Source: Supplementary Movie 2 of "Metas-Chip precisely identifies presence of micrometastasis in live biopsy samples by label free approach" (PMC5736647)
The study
The authors build a microelectronic chip in which single human umbilical vein endothelial cells (HUVECs) are to sit on gold microelectrodes as electrical sensors. Biopsy samples or cancer cell lines are later added and the electrodes' response is recorded with live imaging.

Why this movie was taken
It shows the preparation of the chip, before any sample is added. HUVECs suspended in a dielectrophoresis (DEP) buffer are flowed into the chip cavity (5 µl/min in the Methods) and an AC signal (5 Vpp, 5 MHz) is applied to the electrodes; the chip may also be shaken and rinsed. The view is one panel of optical microscopy, apparently transmitted light, with no fluorescent marker; colours are not labels. No structures are labelled in the frames, so which areas are electrode metal, gap or insulation is unsure. The text gives an electrode size of 10 µm and spacing below 10 µm. There is no scale bar or clock; the frame interval and when the field is on are not stated.

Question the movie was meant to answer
How do suspended HUVECs behave around the electrodes during the DEP loading procedure, and where are they found?

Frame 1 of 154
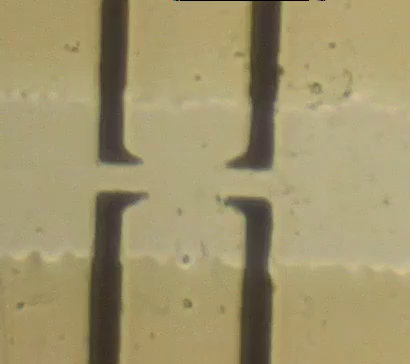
Suspended HUVECs, endothelial cells that normally line the umbilical vein as a flat, adherent sheet, are the cells to be loaded onto this chip. Detached cells round up, typically to around 15 µm across, and have no grip on the substrate until their integrins form adhesions, so flow and electrical forces can move them.

In an AC field, each cell becomes an induced dipole. If the DEP buffer is poorly conducting, as is usual, a 5 MHz field largely bypasses the insulating plasma membrane by capacitive coupling and reaches the ion-rich cytoplasm. An intact cell is then more polarizable than its medium and should be drawn toward the strongest field (positive DEP), expected at electrode tips and edges. The movie tests whether cells gather there, stay suspended or settle elsewhere.

The four dark, light-blocking arms are probably gold electrodes, their flared ends facing in two pairs across narrow gaps; the paler band may be a window in the insulation. No recognizable HUVEC occupies either gap. The scattered specks are much narrower than the arms; if those are about 10 µm wide, the specks are too small for whole HUVECs and are more likely debris, including one at an electrode tip. The site therefore appears unloaded, and one frame cannot show whether the field or flow is on.

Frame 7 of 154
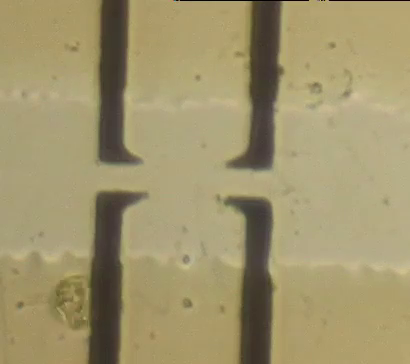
The first whole cell, probably a rounded HUVEC, has arrived and is moving along one electrode arm toward its tip at the gap. It is granular and almost twice as wide as the arm, so about 15-20 µm if the arm is 10 µm wide, which fits a detached endothelial cell. It enters beside the arm, advances farther in each successive frame, and veers sideways until its near side disappears at the metal's edge. Gold probably hides that part because the chip is viewed through the electrode, rather than the cell having been cut or deformed.

The quickening approach fits positive DEP, which strengthens steeply as a cell nears high field and scales with cell volume. Flow could also speed up or steer it, and the small specks are a poor control: most stay put, probably stuck, while a few drift. The cell has not reached the gap, and no stable contact or adhesion is evident yet.

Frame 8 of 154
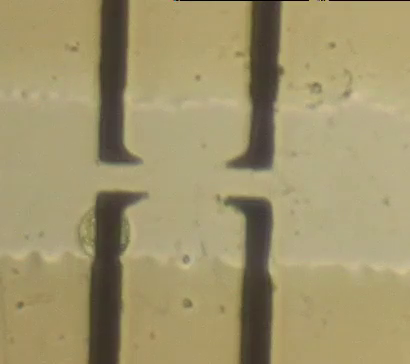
The cell has slid onto the end of the electrode and now straddles the arm just behind its flared tip, although its leading edge has not reached the gap. It covered roughly one and a half of its own diameters in a single frame, moving toward the gap and across the arm. Its rounded rim shows on both sides of the metal, which supports the earlier reading that an intact cell was partly hidden behind opaque gold.

This path fits positive DEP: if the paler band is an insulation window, the cell has entered the zone where bare metal lets the field penetrate the buffer, and the gradient should pull it toward the tip. The few free specks nearby shift much less and not all in the same direction, so uniform flow alone is a weaker explanation, though specks close to the floor would feel slower flow. This is probably still electrical and hydrodynamic transport; nothing yet shows adhesion or spreading.

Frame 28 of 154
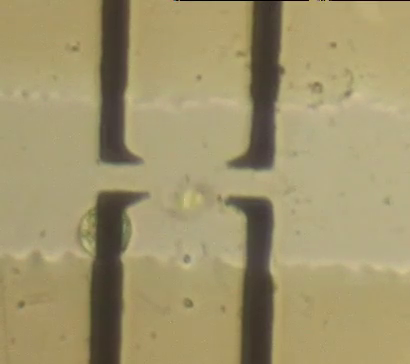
The first cell has gone from fast transport to being held. It still straddles the electrode arm just behind the flared tip, shifting by only a small fraction of its width, while a loose speck between the electrode pairs keeps wandering. Some force therefore probably balances the drag on the cell: positive DEP pressing it against the metal edge, or weak nonspecific sticking. Because it stopped short of the gap, where the strongest field is expected, friction or local field shape may matter too. It remains round, with no sign of spreading.

A second body is now coming in between the two electrode pairs, too blurred to be called a HUVEC. It first shows as a faint smudge nearer the upper tips, then reaches the level of the lower tips as a bright centre within a diffuse halo. Either a rounded cell or a refractile clump outside the focal plane could look like this, so it is probably suspended above the electrodes. Flow, sinking or DEP could each be carrying it, and it has not docked.

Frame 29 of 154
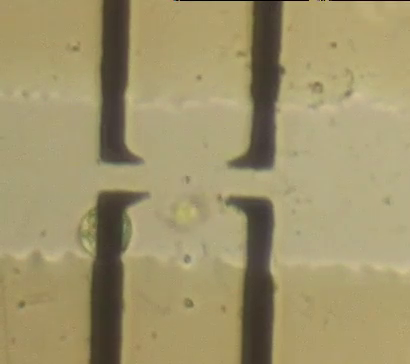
The second body, a cell or clump still suspended above the electrodes, passes the level of both gaps without being caught. It moves by roughly a third of its blurred width, beyond the lower tips and slightly toward the arm holding the first cell. Its centre becomes rounder and its halo somewhat more compact, so it may be sinking toward focus, though it still lacks a sharp rim.

Dielectrophoretic pull falls off steeply with distance from the metal, so a body this high and midway between the pairs would probably be carried mainly by flow. It is heading away from the gaps, whereas the first cell travelled toward them along its arm; one steady, uniform flow does not easily explain both paths, but flow could have changed in between. The speck just behind it barely moves, perhaps because it lies in slower fluid near the floor or is held back by some other force. The first cell remains held and round.

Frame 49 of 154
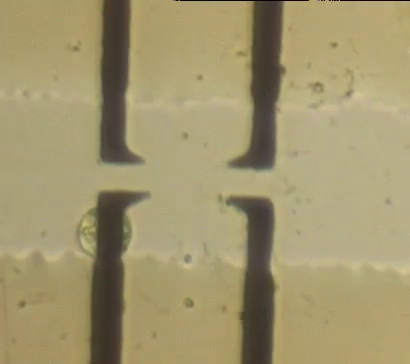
The electrodes let the second body go. It travels away from the gaps, about a third of the held cell's diameter per frame at first and about half that fast once it is in focus, then leaves between the two lower arms without veering to the metal. It proves to be irregular, about half as wide as the held cell, with no smooth rim and a thin strand with smaller fragments running ahead of it. It is therefore probably a damaged cell or clumped debris. The slowing fits a body sinking into slower fluid near the floor. A leaky membrane would let ions escape and weaken positive DEP, although its path midway between the arms could also explain the miss.

Meanwhile a loose speck wanders up between the upper arms. Its steps are irregular in size and direction, so this alone does not show fluid running the opposite way. The first cell stays put and round, consistent with continued trapping or weak sticking, with no visible spreading. Both gaps remain empty.

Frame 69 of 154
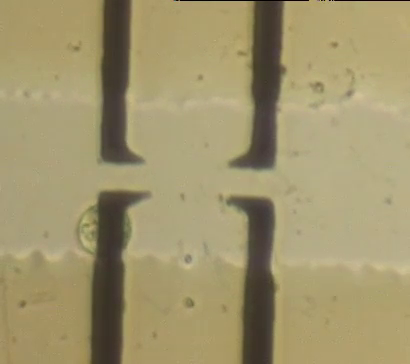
The first cell, probably a HUVEC, remains held on its electrode and is not fixed rigidly. Late in the interval it slides back toward the gap by about a twentieth of its width, both of its visible edges moving together. Positive DEP pulling against friction at the metal would do this, but weak sticking plus a local eddy could too.

The loose speck returns from between the upper arms to the level of the lower tips, a little more than the cell's diameter in all. It gets there by irregular steps of about a seventh of that diameter, nearly independent from frame to frame, as in a random walk, so weak changing flow is possible but not shown. Sideways it behaves differently: it has ranged over two cell diameters along the arms, yet strays no more than about a third of a diameter from the midline between the electrode pairs. A force probably holds it there. Negative DEP, which pushes poorly polarizable particles to the field minimum, is one candidate; at 5 MHz it drives 1 µm plastic beads away from electrode edges (PMC4029698). The cell stays round, with no spreading, and both gaps remain empty.

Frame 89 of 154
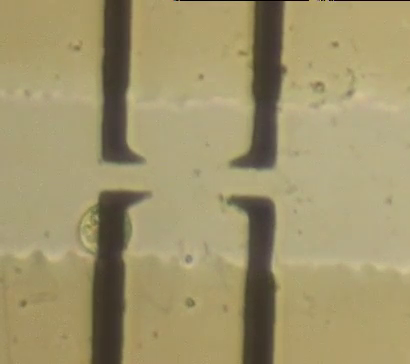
The held cell, probably a HUVEC, stays docked behind the electrode tip but probably turns a little in place. Its granules shift toward the tip side and against the metal edge, while its outline moves by no more than a few hundredths of its width. That suggests slight rolling in the trap, though granules moving inside the cell or a small focus change could look similar. A cell that can roll is not yet firmly adhered.

The loose speck first wanders away from the gaps by somewhat under half the cell's diameter, then goes back by about one diameter in a few frames, ending midway between the two pairs. Its steps remain close to random along the arms and its sideways position remains confined, so this is not a clear reversal of flow and tests the hold on the cell only weakly. Positive DEP pinning or nonspecific sticking would each keep the cell here, and only switching off the field could separate them. The rim remains smooth and round, with no spreading, and both gaps stay empty.

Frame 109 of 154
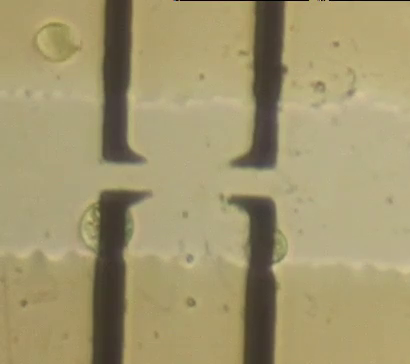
A second electrode has now captured a cell, probably another rounded HUVEC. The cell first appears as an out-of-focus bright body beside the arm opposite the first cell, travels along that arm's inner side at almost one of its own diameters per frame, sharpens as it comes down, and by frame 100 straddles the metal just inside the insulation border. It then shifts a little farther across, so its granular edge shows mainly on the outer side, and stays there, still rounded.

This nearly repeats the first capture, with an approach along the arm and then a hold within the window behind the tip. A repeated route and stopping place favours positive DEP, but flow could still help deliver the cell. The loose speck drifts slightly the other way during the approach, by no more than its usual random wandering, so it says little about flow. Sticking could help hold the cell.

A third rounded cell enters beside an upper arm and moves toward the window slowly, about a fifth of its diameter per frame. The apparent nub on its rim coincides with stationary debris. The first cell remains held, and both gaps are empty.

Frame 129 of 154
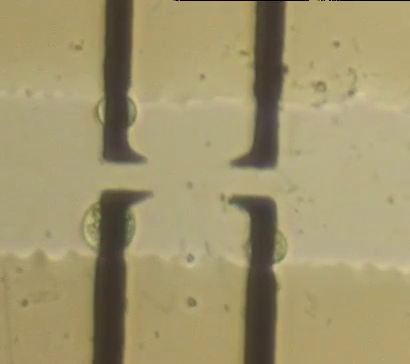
A third electrode has captured a rounded cell, probably another HUVEC, and the way it arrives favours positive DEP. The cell moves diagonally toward the upper arm and speeds up: its steps grow from about a fifth of its diameter per frame to a third, then a half, and the last jump, by frame 113, carries it more than one diameter onto the metal at the insulation border. There it stops and straddles the arm. Positive DEP rises steeply close to an electrode edge, so a final rush and a sudden stop are expected; steady flow would give neither, though a brief pulse of flow cannot be excluded. Its rim sharpens as it arrives, so it has probably been drawn down from above the electrode.

Captured cells have now arrived from both sides of the gaps, each stopping across its own arm within the window, which one uniform flow would not do. Bare metal there probably gives a strong enough edge field to pin them, with contact friction or weak sticking keeping them from sliding to the tips. All three remain rounded without spreading; the fourth electrode and both gaps are still empty.

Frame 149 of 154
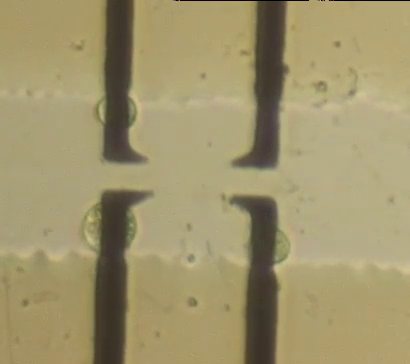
All three captured cells, probably HUVECs, stay pinned across their electrode arms. The loose speck between the pairs wavers near the gaps, then moves past the lower tips by about the first cell's diameter, nearly half of it in one frame, its largest single step so far. A short pulse of fluid may therefore have passed, and no cell is carried off. A holding force resists whatever drag there was, whether positive DEP at the metal edge, early nonspecific sticking, or both.

The cell opposite the first one edges slightly farther out from its arm, by about a fifteenth of its width, around the time of the speck's jump. It may have slid or rolled a little, which would suggest that its contact is not yet rigid.

All three stay round and smooth-rimmed, with no spreading. In culture, endothelial cells generally take tens of minutes or longer to flatten, so this could be physical trapping before firm integrin adhesion, although the frame interval is unknown. No new cell arrives; the fourth arm and both gaps remain empty.

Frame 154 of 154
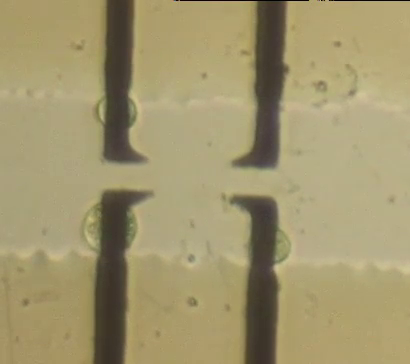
The three captured cells, probably HUVECs, did not visibly change, so the movie ends with loading by capture but no sign of attachment. Each still straddles its own arm within the window, round and smooth-rimmed. This interval tests the hold only weakly, because the loose speck just wavers by a small fraction of a cell diameter and nothing else moves.

Taken together, three cells arrived from opposite sides of the gaps, each along or toward a separate arm, and two of them sped up as they neared the metal. This favours positive DEP, with contact friction or weak sticking probably contributing. The speck, by contrast, stayed near the midline between the pairs all movie with little net travel, so fluid there carried it nowhere overall. The cells stopped at bare metal behind the tips rather than bridging the gaps, and one arm remains empty, so capture is selective for electrodes but not precise. Such contact could let a cell influence the electrode's impedance. Whether it stays after the field is off, or later adheres and spreads, is not shown.

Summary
Rounded endothelial cells, probably HUVECs, are captured one per electrode from suspension. In a 5 MHz field, an intact cell in poorly conducting buffer should be more polarizable than the fluid and drawn toward high-field metal edges (positive DEP), against fluid drag. No clock is given, so times are frame numbers.

All electrodes start empty (frame 1). The first cell travels along its arm (frame 7), slides onto it behind the tip (frame 8) and is held there to the end, rocking by a few hundredths of its width and probably rolling a little. An irregular body, out of focus between the electrode pairs in frame 28, passes uncaptured and leaves by about frame 42. A second cell docks on the opposite arm at frame 100. A third accelerates onto an upper arm at frame 113. At frame 154 three arms each hold one round, unspread cell; the fourth arm and both gaps are empty.

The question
The movie answers where the cells are found fairly clearly, and why they stop there only partly. Suspended cells move along or toward separate arms and stop across them, within the paler band behind the tips, not in the gaps (frames 8, 100, 113 and 154). They come from opposite sides of the gaps, and the first and third speed up as they near the metal, the third covering more than its own diameter in its last step (frames 109–113). That favours positive DEP over carriage by one steady flow. A loose speck wanders almost at random along the arms, so its short drifts do not show which way fluid moved and test the hold on docked cells only weakly. The field state is unknown, no field-off control is shown, and weak sticking could contribute. Cell identity, adhesion and electrical coupling are not shown.

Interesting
1. Captured cells park behind the tips, and the third sits at the apparent insulation border. The first bare metal edge a cell meets may trap it, with friction or stickiness preventing further sliding. The position is clear; the cause is a guess. Field modelling, voltage changes and switching the field off would test it.

2. The irregular body passes while rounded cells are captured. Capture might favour intact membranes, because leaky cells lose ions and polarize less; in another device, dead yeast gathered in low field and live yeast in high field (PMC5288801). Confidence is low: it is one object, possibly debris, and it travelled midway between the arms. Loading a live/dead-stained mixture and scoring capture would test this.

3. The speck roams two cell diameters along the arms but stays within about a third of a diameter of the midline between the pairs. Negative DEP may hold it at a field minimum while positive DEP collects cells at the edges; 1 µm plastic beads are pushed away from electrode edges at 5 MHz (PMC4029698). The confinement is measured; the cause is a guess, and circulating flow is an alternative. Tracking specks with the field on and off would test it.

4. The first cell is a third or more wider than the third, implying over twice the volume if both are spheres. Cell-cycle stage, swelling or natural variation could explain this, and size could alter both DEP force and electrode coverage. Measuring diameter alongside DNA content, buffer osmolarity and impedance per electrode would test it.

